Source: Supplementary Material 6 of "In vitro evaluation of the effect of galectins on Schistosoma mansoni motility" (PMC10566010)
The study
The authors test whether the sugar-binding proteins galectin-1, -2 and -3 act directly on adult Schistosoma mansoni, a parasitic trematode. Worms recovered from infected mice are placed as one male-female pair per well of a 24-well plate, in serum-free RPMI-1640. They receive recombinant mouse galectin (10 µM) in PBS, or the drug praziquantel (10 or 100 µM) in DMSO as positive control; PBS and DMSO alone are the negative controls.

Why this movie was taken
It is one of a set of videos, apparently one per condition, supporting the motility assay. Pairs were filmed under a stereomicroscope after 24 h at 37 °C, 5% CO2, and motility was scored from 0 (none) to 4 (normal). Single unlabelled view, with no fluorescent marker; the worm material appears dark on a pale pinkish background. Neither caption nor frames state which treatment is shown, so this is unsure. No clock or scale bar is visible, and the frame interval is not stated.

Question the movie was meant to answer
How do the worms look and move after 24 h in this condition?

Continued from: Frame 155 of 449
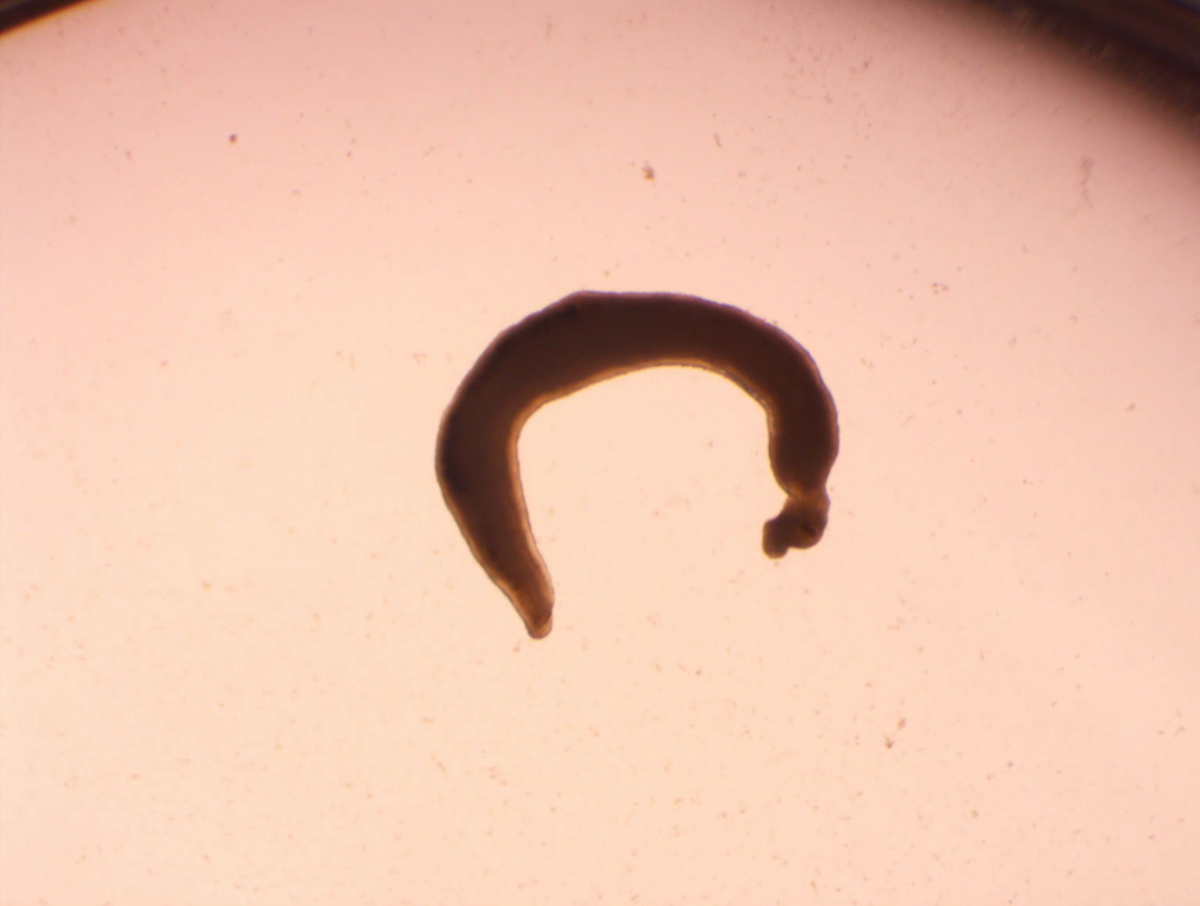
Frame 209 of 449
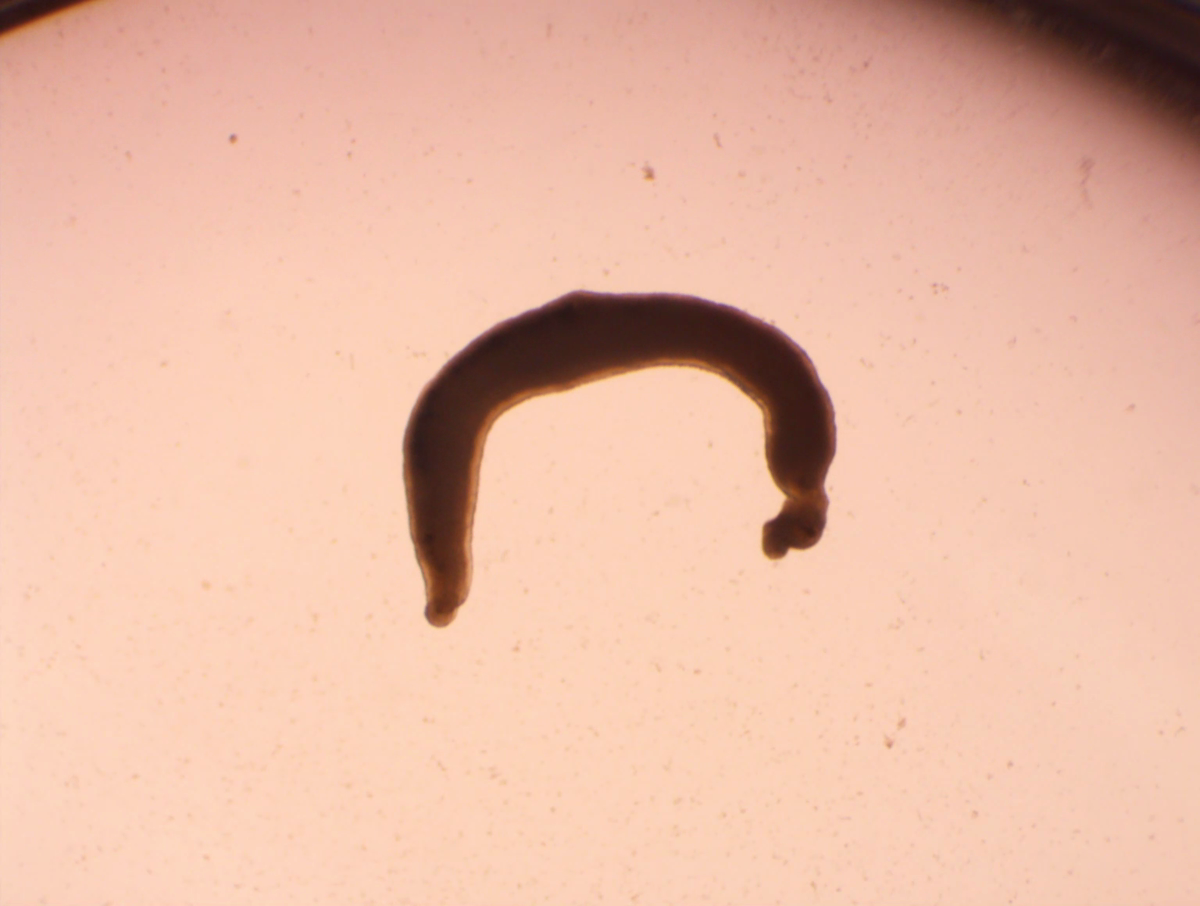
The worm reverses its bend, making the first clear return stroke. The tail creeps inward a little more, pauses near mid-interval, then swings outward, slowly at first and fastest at the end, well past where it started. Simple elastic recoil would usually start fast and fade, so this acceleration favours active shortening of longitudinal muscle on the outer side as the inner side relaxes. Progressive release of inner-side tension could look similar.

The posterior bend opens and its corner moves outward, while the midbody bump and head hardly move, so the drive lies mainly behind the bump. The tail tip also changes from pointing inward to kinking slightly outward beyond a rounded inner bulge, which suggests local contraction near the tip as well.

The movement is therefore not strictly one-sided, as I described it earlier: opposing muscle is probably available and the inner contraction can let go. Fixed spastic contraction of the posterior body becomes less likely, although the front stays stout and nearly still. The treatment remains undetermined.

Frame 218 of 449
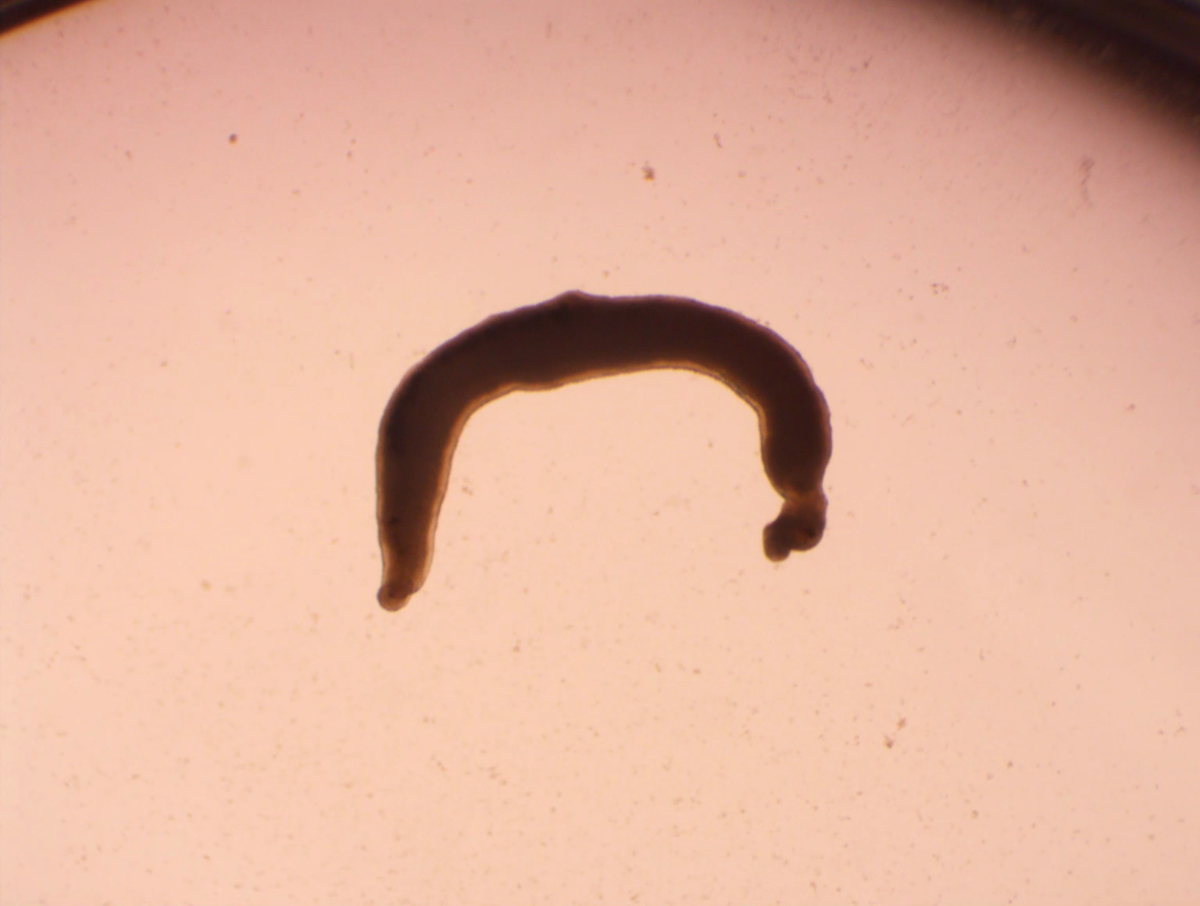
The worm continues its return stroke, but the drive is fading. The tail enters the interval fast, drops to about half that speed within a few frames, then swings outward steadily at the lower pace. The burst is over and a weaker pull remains: outer-side longitudinal muscle probably eases off after its peak, though steady release of the inner side, or elastic return after the burst, would look similar. The slowing alone does not favour active contraction.

The opening now takes place in the midbody. The hinge just behind the small bump opens by about seven degrees while the posterior corner keeps its angle, so the posterior third turns mainly because it is carried. There the outer wall flattens and the bump stands out more, while a low shoulder grows on the inner wall. Outer-side shortening could explain the flattening and bunching; the inner shoulder may be soft tissue displaced by local contraction, or slight rolling of the body.

The front of the trunk shifts only a little and the head tip stays put, so the anterior still acts as a pivot or anchor. The rear of the body can therefore sustain an opposing stroke, which argues further against rigid contraction there.

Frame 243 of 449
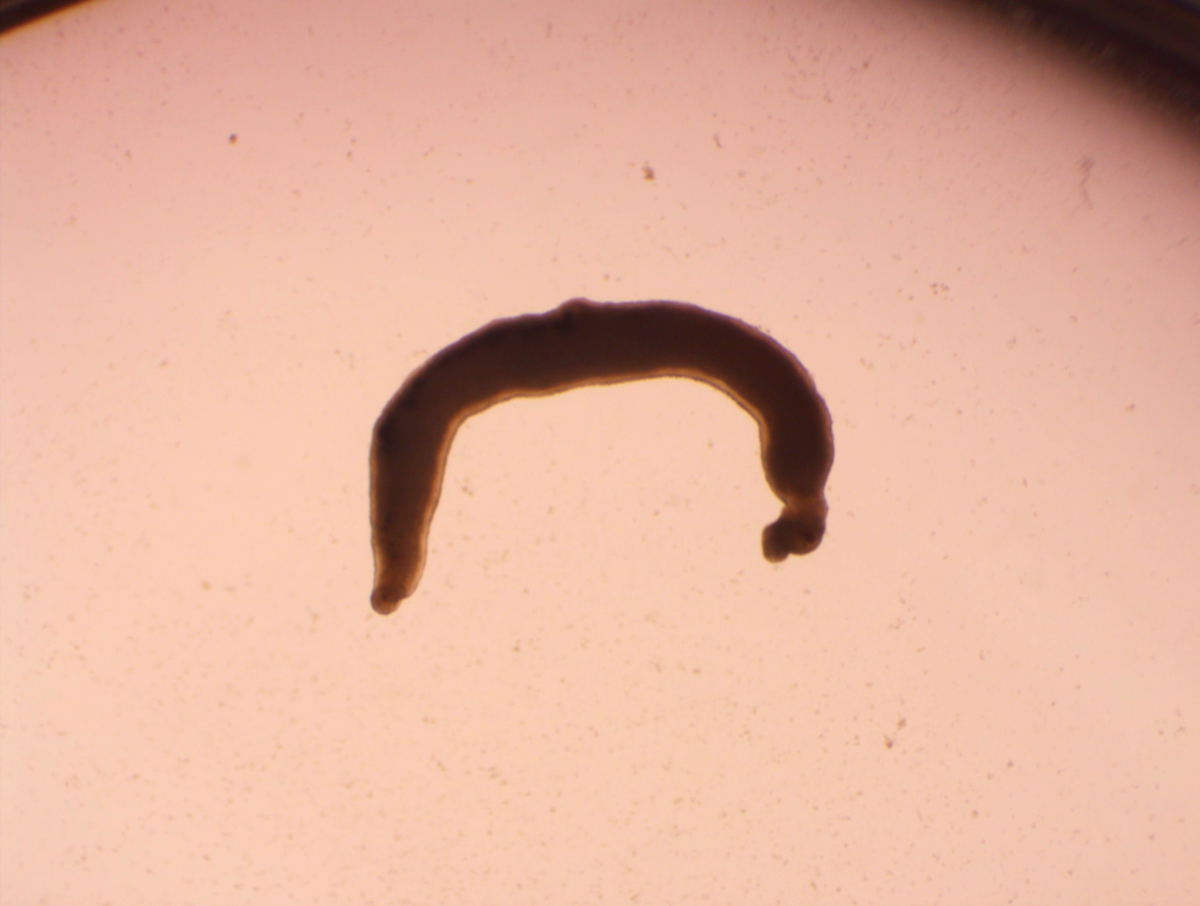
The worm ends its outward stroke and begins a new inward one, so its rear is now bending in alternation. The tail keeps swinging outward at first, slows to a turning point around mid-interval, then returns almost to where it began, losing speed again by the end. Outer-side longitudinal muscle probably lets go as the inner side is recruited again; elastic return toward a resting curve could also drive this gentle reversal.

Both phases turn on the hinge behind the midbody bump, which opens and then closes by about four degrees, while the bend at the posterior corner keeps its angle and the posterior third is carried. The body does not simply retrace its path, however: the low inner shoulder behind the bump flattens, the outer wall there stays straightened, and the outer contour at the corner becomes more angular without the corner itself closing. The midbody sinks slightly toward the head side, and the head tip stays put.

This short cycle strengthens the case for working antagonistic muscle and against a rigidly contracted rear. The front remains stout and nearly still, and the treatment is still undetermined.

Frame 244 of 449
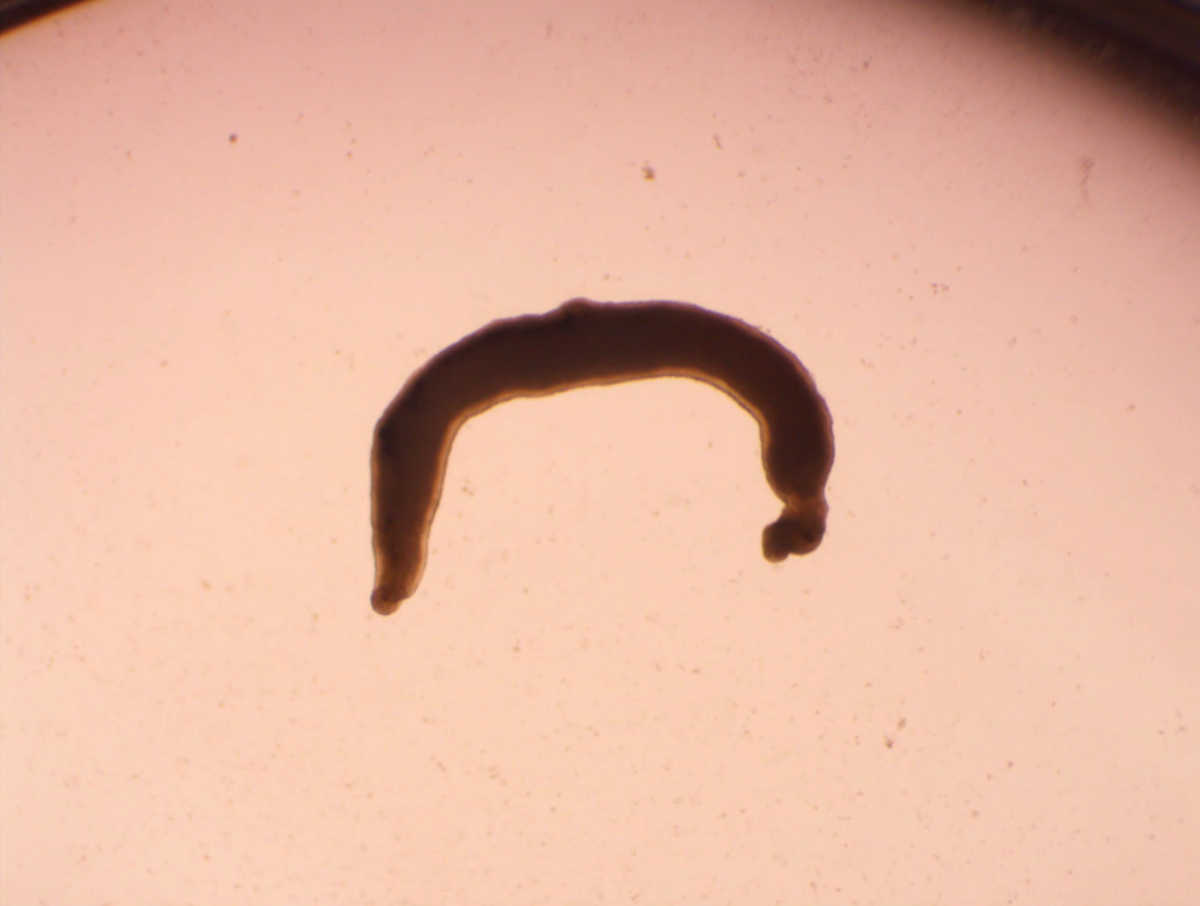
The worm holds its posture over this single-frame step: the posterior corner, the tail, the midbody bump and the head all keep their places within the variation expected between neighbouring frames. The new inward stroke therefore shows no twitch or sudden jump here, which fits the slow, graded bending seen so far, with tension in the posterior longitudinal muscle probably changing only gradually. One step is too short to show whether that stroke is continuing, pausing or ending, and it adds nothing about the treatment.

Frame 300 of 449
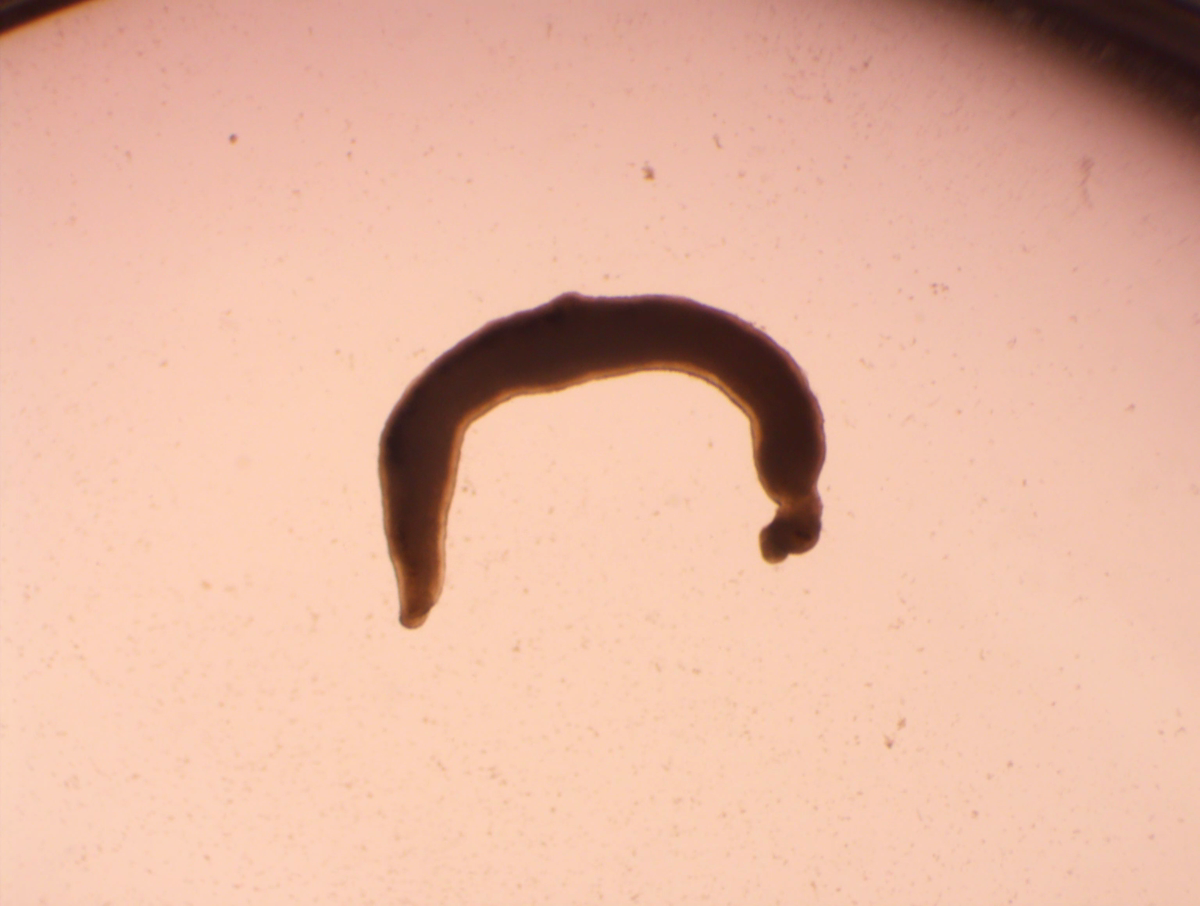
The worm completes another inward stroke in two pushes and then starts to reverse, so its alternation continues. The tail first drifts inward, briefly gives back a little near mid-interval, then swings inward faster before pausing at its inner limit and swinging more than halfway back. Inner-side longitudinal muscle is probably recruited in two bouts with a short release between them; elastic return could contribute to the backward swings. A low shoulder on the inner wall behind the bump rises and subsides during the stroke, which fits brief local contraction or slight rolling.

The hinge behind the bump does the work again: it closes by about ten degrees on the way in, while the posterior corner opens slightly rather than closing. On the way back this hinge opens by about five degrees, and the midbody and anterior trunk shift the same way while the head tip barely moves. The posterior third is therefore mostly carried in both directions, and the front of the trunk, pivoting at the neck, takes part in reversal.

The tail tip has largely lost its outward kink, so local tension there has probably eased. Thickness changes little, and the treatment remains undetermined.

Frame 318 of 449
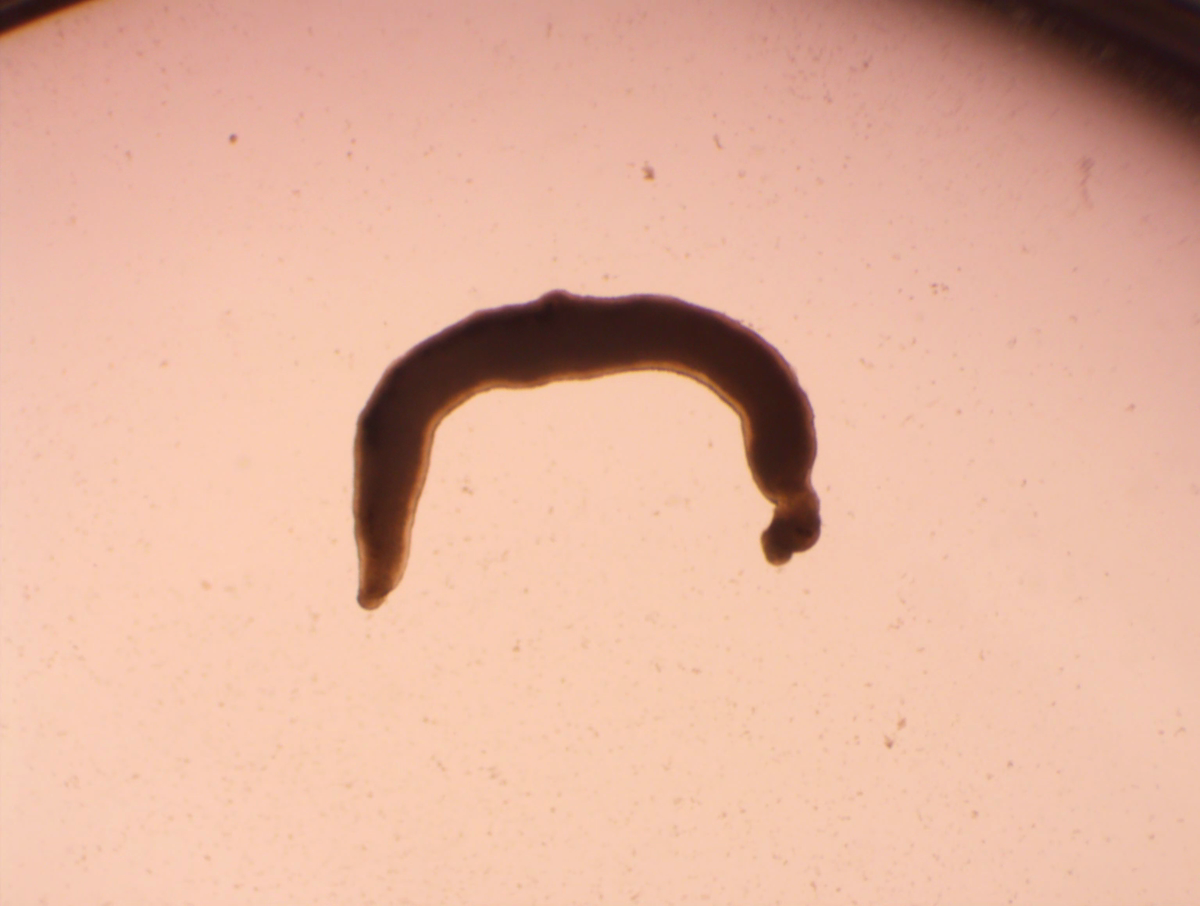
The worm carries its second outward stroke on, and the whole arch opens before the stroke dies out. The tail starts slowly, swings outward, moves fastest late in the interval, then comes to rest as the interval ends. Passive recoil would usually be fastest at the start, so outer-side longitudinal muscle is probably shortening, although gradual release of the inner side could look similar.

The posterior third turns by about the same amount as the segment ahead of it, so the corner does not open and the tail's movement there is carriage. The main hinge lies near the midbody bump: the outer wall dips just behind it, the bump stands out more sharply, and the low inner shoulder rises again. Because these changes also accompanied the earlier outward stroke, local outer-side contraction here now looks like a repeated part of opening, though slight rolling remains possible.

The front of the trunk opens by a few degrees and the forebody turns outward with it, while the head tip stays put, again as a pivot or anchor. The alternation continues without elongation or crawling.

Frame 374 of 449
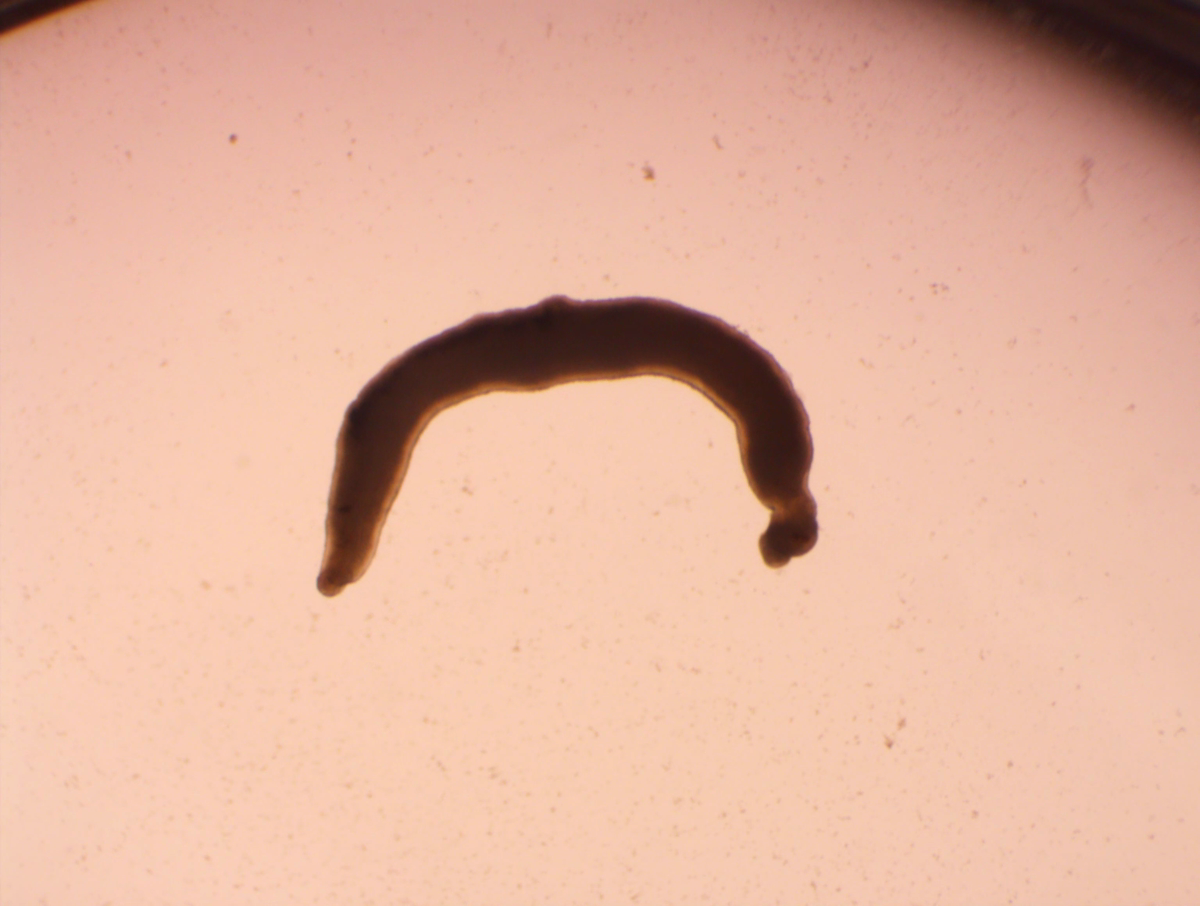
The worm bends inward twice, each time following with a longer outward stroke, and so ends with its arch wider than at the start. The tail moves toward the head side early on and swings back out; near mid-interval it turns inward again for a few frames, by about 2% of body length, then swings out once more and slows to rest. Two short cycles in one interval fit alternating recruitment of inner and outer longitudinal muscle better than one passive recoil, though stepwise release of tension, with elastic return between, could look similar.

The main hinge has moved back to the posterior corner. The posterior third turns outward by roughly ten degrees while the segment ahead changes by only a few, so the net opening is mostly local bending rather than carriage. The inner corner tightens during the first inward bend, then opens into a gentler curve.

The low shoulder behind the bump flattens and rises again with the reversal, supporting its link to opening. The head tip and front trunk barely move, so the rear muscles keep alternating; the treatment remains undetermined.

